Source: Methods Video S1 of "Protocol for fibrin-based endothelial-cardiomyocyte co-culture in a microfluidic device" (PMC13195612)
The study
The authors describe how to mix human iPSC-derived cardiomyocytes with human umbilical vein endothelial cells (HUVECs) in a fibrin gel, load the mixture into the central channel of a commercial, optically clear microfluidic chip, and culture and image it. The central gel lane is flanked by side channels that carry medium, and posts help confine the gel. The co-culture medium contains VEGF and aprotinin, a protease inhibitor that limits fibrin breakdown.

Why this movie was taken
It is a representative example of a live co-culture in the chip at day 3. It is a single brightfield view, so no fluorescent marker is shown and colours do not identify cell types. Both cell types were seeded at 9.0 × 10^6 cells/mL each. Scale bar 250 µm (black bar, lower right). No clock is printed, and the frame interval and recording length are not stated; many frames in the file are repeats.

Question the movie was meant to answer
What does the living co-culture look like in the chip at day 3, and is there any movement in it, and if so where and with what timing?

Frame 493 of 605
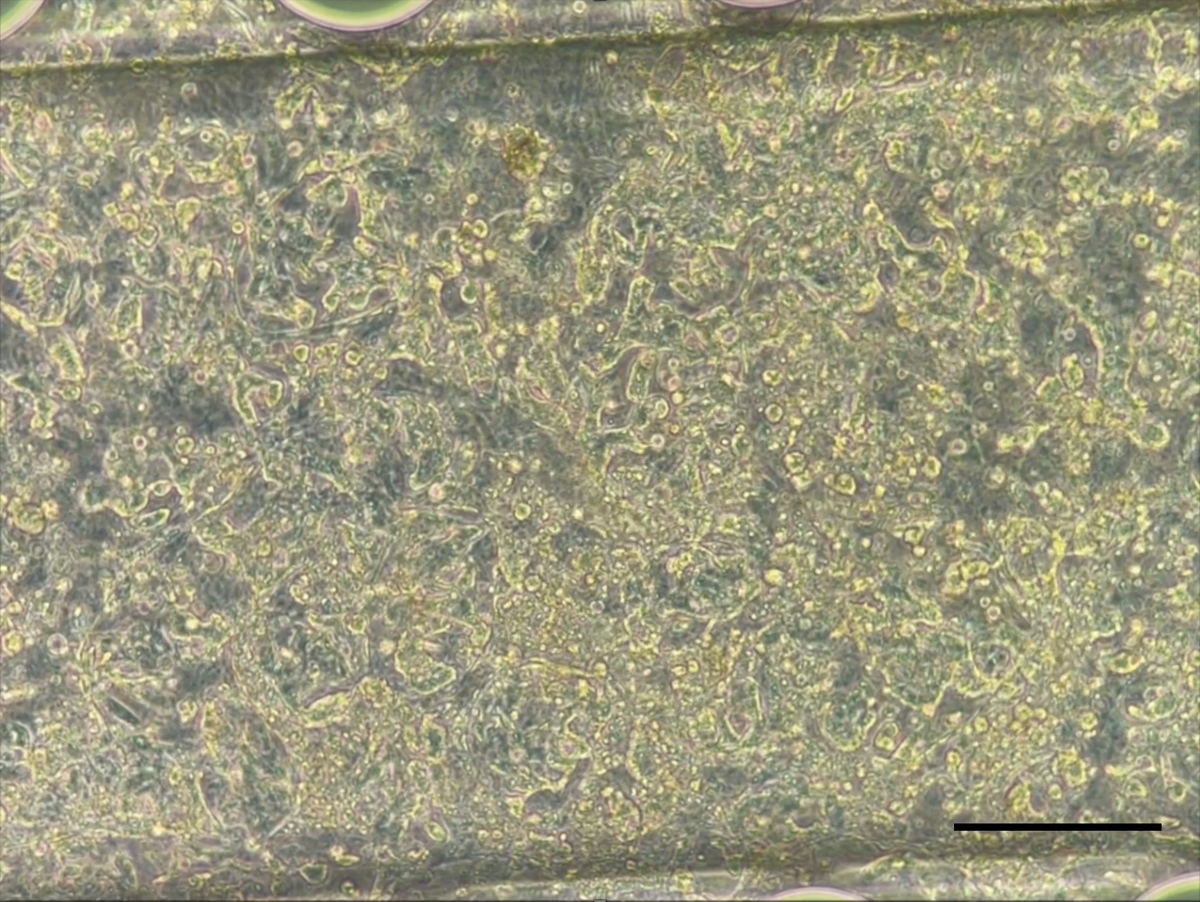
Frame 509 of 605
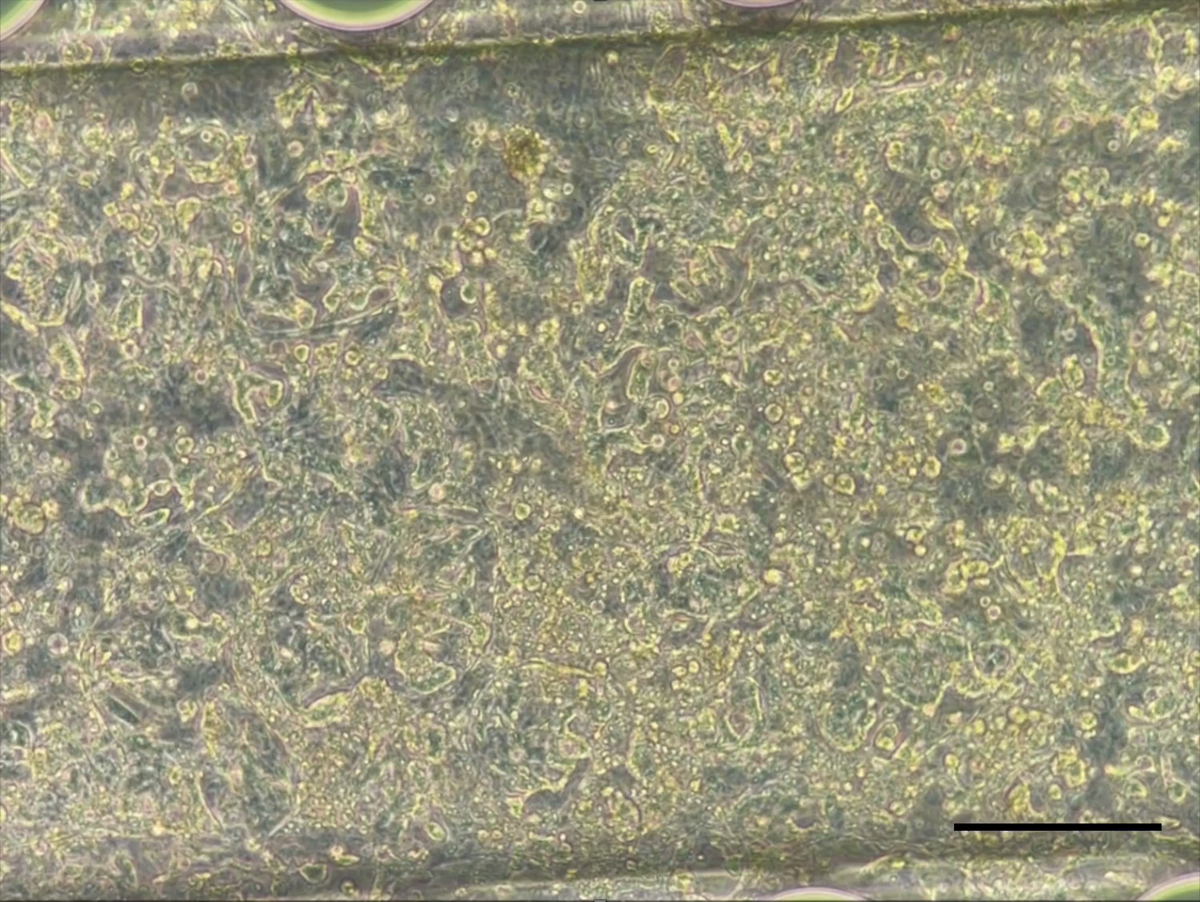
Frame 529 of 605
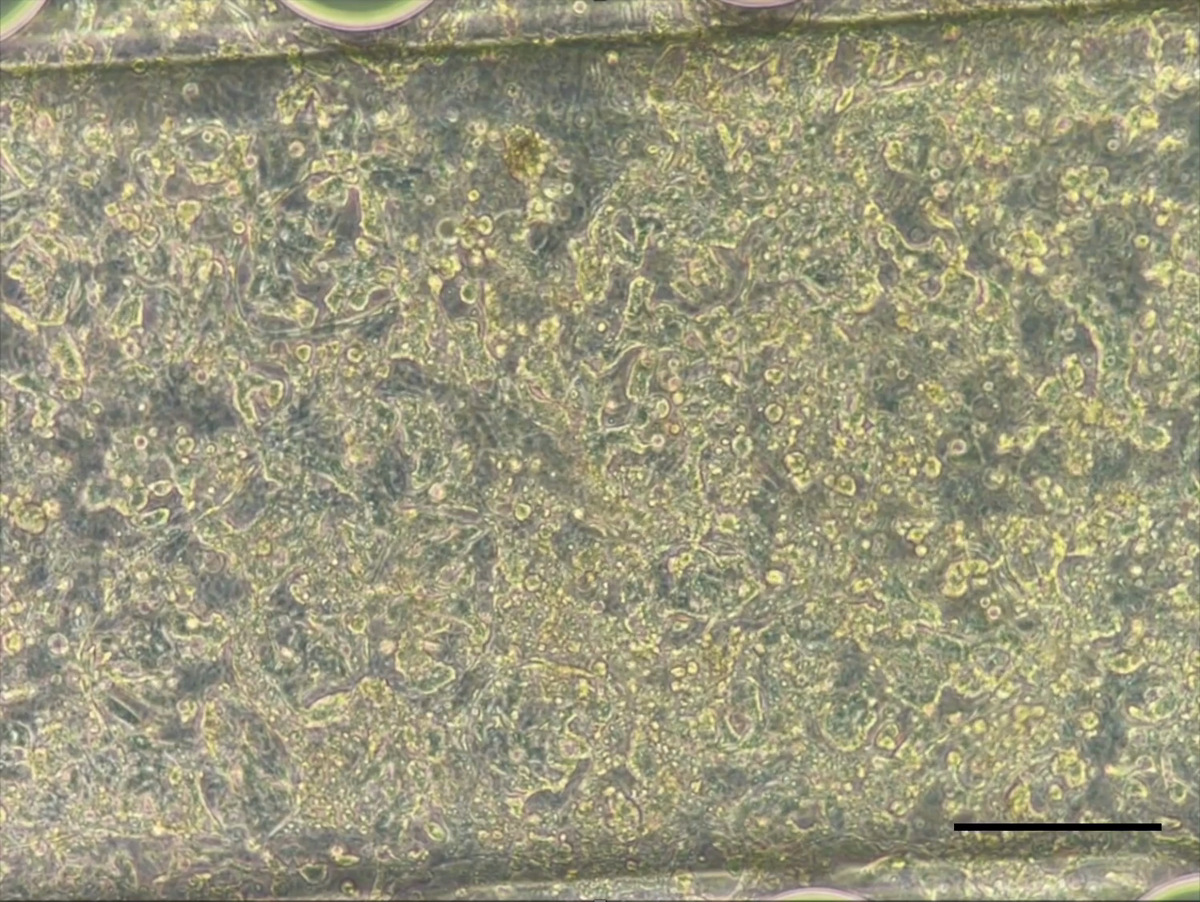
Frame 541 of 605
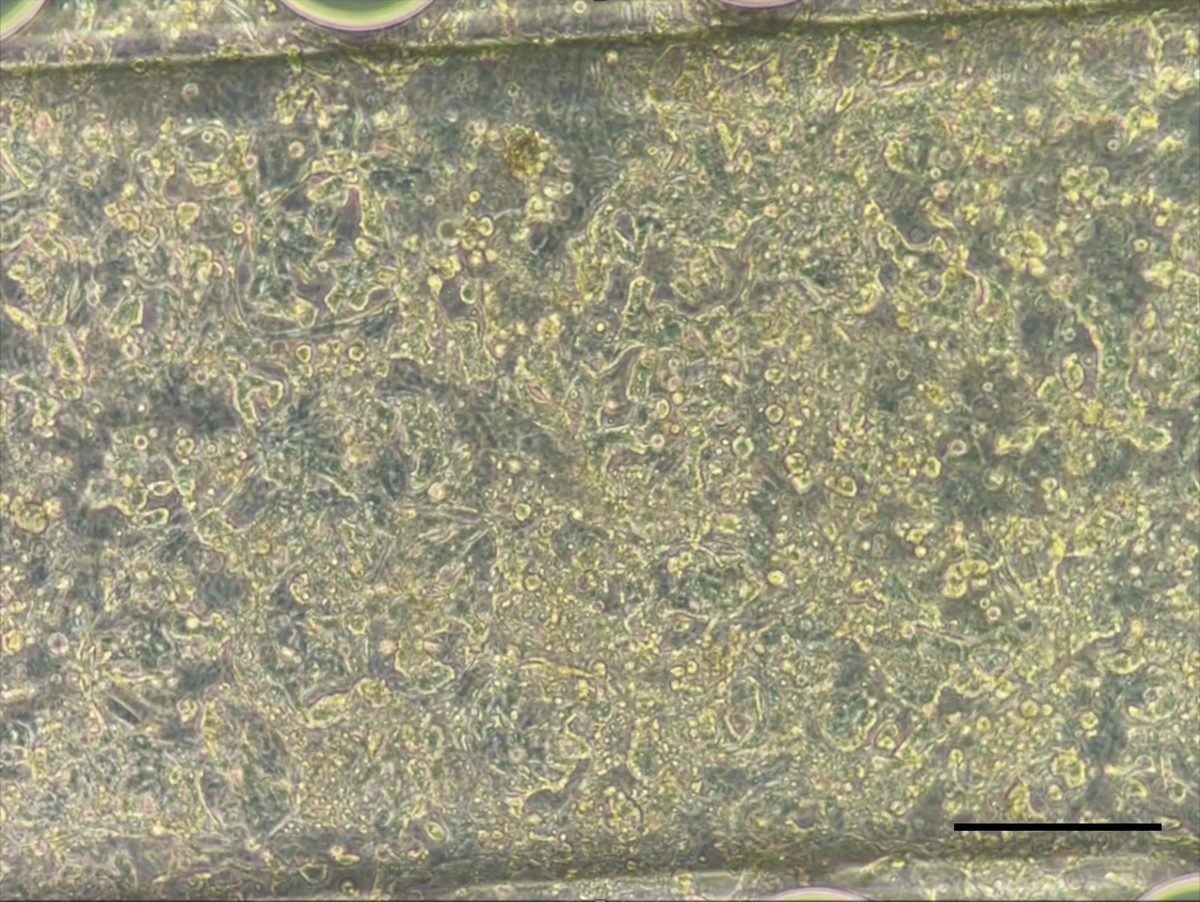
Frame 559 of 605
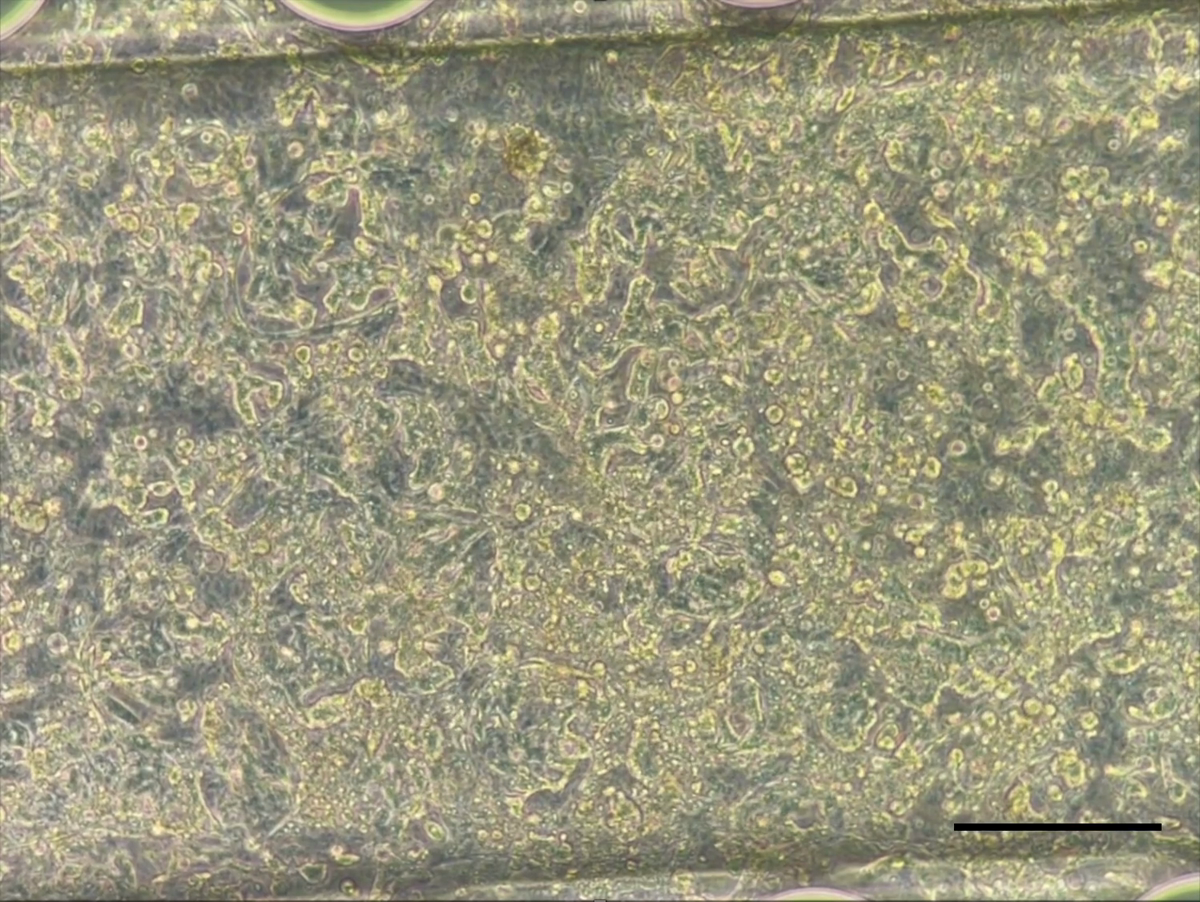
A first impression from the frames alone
Possible second beat late in the movie, in the same order as the first. The notes dismissed late changes as blur, but their order is suggestive. Local change peaked in the round-cell half by frame 529, and outlines around the gaps in the elongated-cell half differed by 559. This matches the order, and roughly the delay, of the first event. If real, the movie holds two cycles separated by a long rest of several hundred frames. A repeated order with the same lag would favour one domain driving the other over two independent pacemakers. This is a hypothesis; I cannot see clear displacement in the contact sheets.

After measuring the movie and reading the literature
Second two-step beat, but two patches change
The day-3 heart-cell and vessel-cell gel beats twice in this clip, each time with the right side first and the left side after nearly the same delay, while one patch contracts only with the second beat and another only after the first.

What is missing comes first. There are two beats in one recording, with no clock, no electrical or calcium signal, no cell labels and no second live movie (the other is a fixed z-stack). Cause is therefore untested.

What is seen is clear. The first reader guessed a second beat near the end from still frames; it is there, and as strong as the first. Right and left stay at or below 0.13 px from frames 217 to 445, then rise to about 1 px. The tracker recovered a known shift exactly.

In 2 of 2 beats the right contracts first and bottom-middle, left and lower-left follow together. The right-to-left lag is 33 then 38 frames by half-rise, 38 and 38 by fastest rise, in a cycle of about 450. Texture change measured without any warp model gives 34 and 38-40, and 72 of 74 left tiles follow the right in both beats. Much of the right field moves within a few frames; timing then steps across a narrow zone.

Not everything repeats. A lower-right patch about 200 um wide barely changes in beat 1 (0.048) and changes strongly in beat 2 (0.31). A lower-left corner does the reverse: it contracts late after beat 1, from about frame 131 to 199 (0.202), and stays still (0.011 or less) to the end of the file, 22-24 frames beyond its expected time. Counts are 303 tiles active in both beats, 8 only in the second and 8 only in the first. The beats thus share a core sequence but not every patch. This weakens the reader's inference that a repeated lag favours one domain driving the rest.

My best reading is spontaneous cardiomyocyte beating in weakly coupled islands, with the right driving the left (0.55). Separate pacemakers matched within about 1% in rate, or a source outside the field, would look the same over two beats. The variable patches may be failed conduction, slow local pacemakers or, for the corner, a longer delay. Motion timing need not be electrical timing (PMC9299844).

The source paper calls the movie representative and mentions early spontaneous beating; its contraction plots are from day-5 droplets and not by region. The other figures show staining or schematics. The nearest result opened is delayed, blocked conduction in sheets with many non-conducting cells (PMC6438583). What is left is one example in an endothelial-cardiomyocyte fibrin chip: a new case of a known kind, and a warning that one whole-field contraction trace would merge domains and hide skipped patches.

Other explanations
1) Separate pacemakers in right and left with nearly equal rates (0.25). For: two beats cannot exclude it, a rate match within about 1% keeps the lag, and the two patches do behave independently. Against: bottom-middle, left and lower-left start within 3-6 frames of one another in each beat.
2) Common driver outside the field (0.15). For: the far-right strip rises slightly earlier in both beats (40.6 against 44.1; 491.2 against 492.2). Against: no direct evidence.
3) Mechanical pull or stretch triggering (0.05 as main cause). For: slow small motion precedes the active rise in x 200-400. Against: left peaks while the right relaxes; the lower-right core was pulled about equally in both beats (about 0.25 px) but contracted in one. Stretch-triggered firing is not excluded.
4) Drift, focus, blur or codec artefact (<0.01). Against: domains move at different times; result survives warp removal and warp-free registration.
5) Looped footage (<0.01). Against: closest frame pairs differ by 7.0-9.9 grey levels and two patches differ.
6) For the two patches only: own slow pacemakers (about 0.45) against failed or recruited conduction (about 0.45). The lower-left corner may also be merely later in beat 2, since the file ends about 22-24 frames after its expected time.

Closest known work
Nearest: PMC6438583 (opened at passages): myocyte monolayers and model with many non-conducting cells; waves are blocked at multiple sites and continue 'after a short delay'. Same: stepwise delayed activation in tissue diluted with non-myocytes. Differs: fibroblast-rich 2D sheets, stimulated, electrical waves. Left as new: the same kind of stepwise delay seen as contraction in 2 of 2 spontaneous beats of one HUVEC/hiPSC-CM fibrin chip, with 2 patches that vary between beats.
PMC5339708 (opened at passages): activation maps, pacemaking sites, about 35-120 mm/s in hESC-CM sheets; no stepwise delay in the passages read.
PMC9299844 (opened at passages): hiPSC-CM sheets on rigid surfaces show variable, delayed contraction despite identical action potentials; warns that motion timing is not electrical timing. Absent on hydrogel.
PMC10362508 (opened at passages): vascularised hiPSC cardiac microtissues in fibrin chips, vessels moving in synchrony with myocytes; no regional delay in the passages read.
PMC10786677 (opened at passages): HUVEC/hiPSC-CM gel beating at day 3; no regional timing in the passages read.
Not opened (search results only): PMC10920281, PMC5081362, PMC7113375 (non-myocyte coupling alters conduction), PMC13441843 (simulated intermittent inactive cells), PMC4829862 (discordant alternans islands).

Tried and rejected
Whole-frame differencing mixes warp and motion. First 40 px tracker run diverged, was caught by the known-roll test and discarded. Looped footage rejected. My first version treated only the lower-right patch as variable; the reverse search found the lower-left corner varying the other way, and checks showed it is real motion, so the claim that the beats follow the same script was narrowed to four main regions. 2:1 conduction not claimed: two beats cannot show it. Seconds and mm/s not given: no clock, many repeats. Cell types not assigned: brightfield only. All 10 searches used; open-access title/abstract search cannot prove absence.

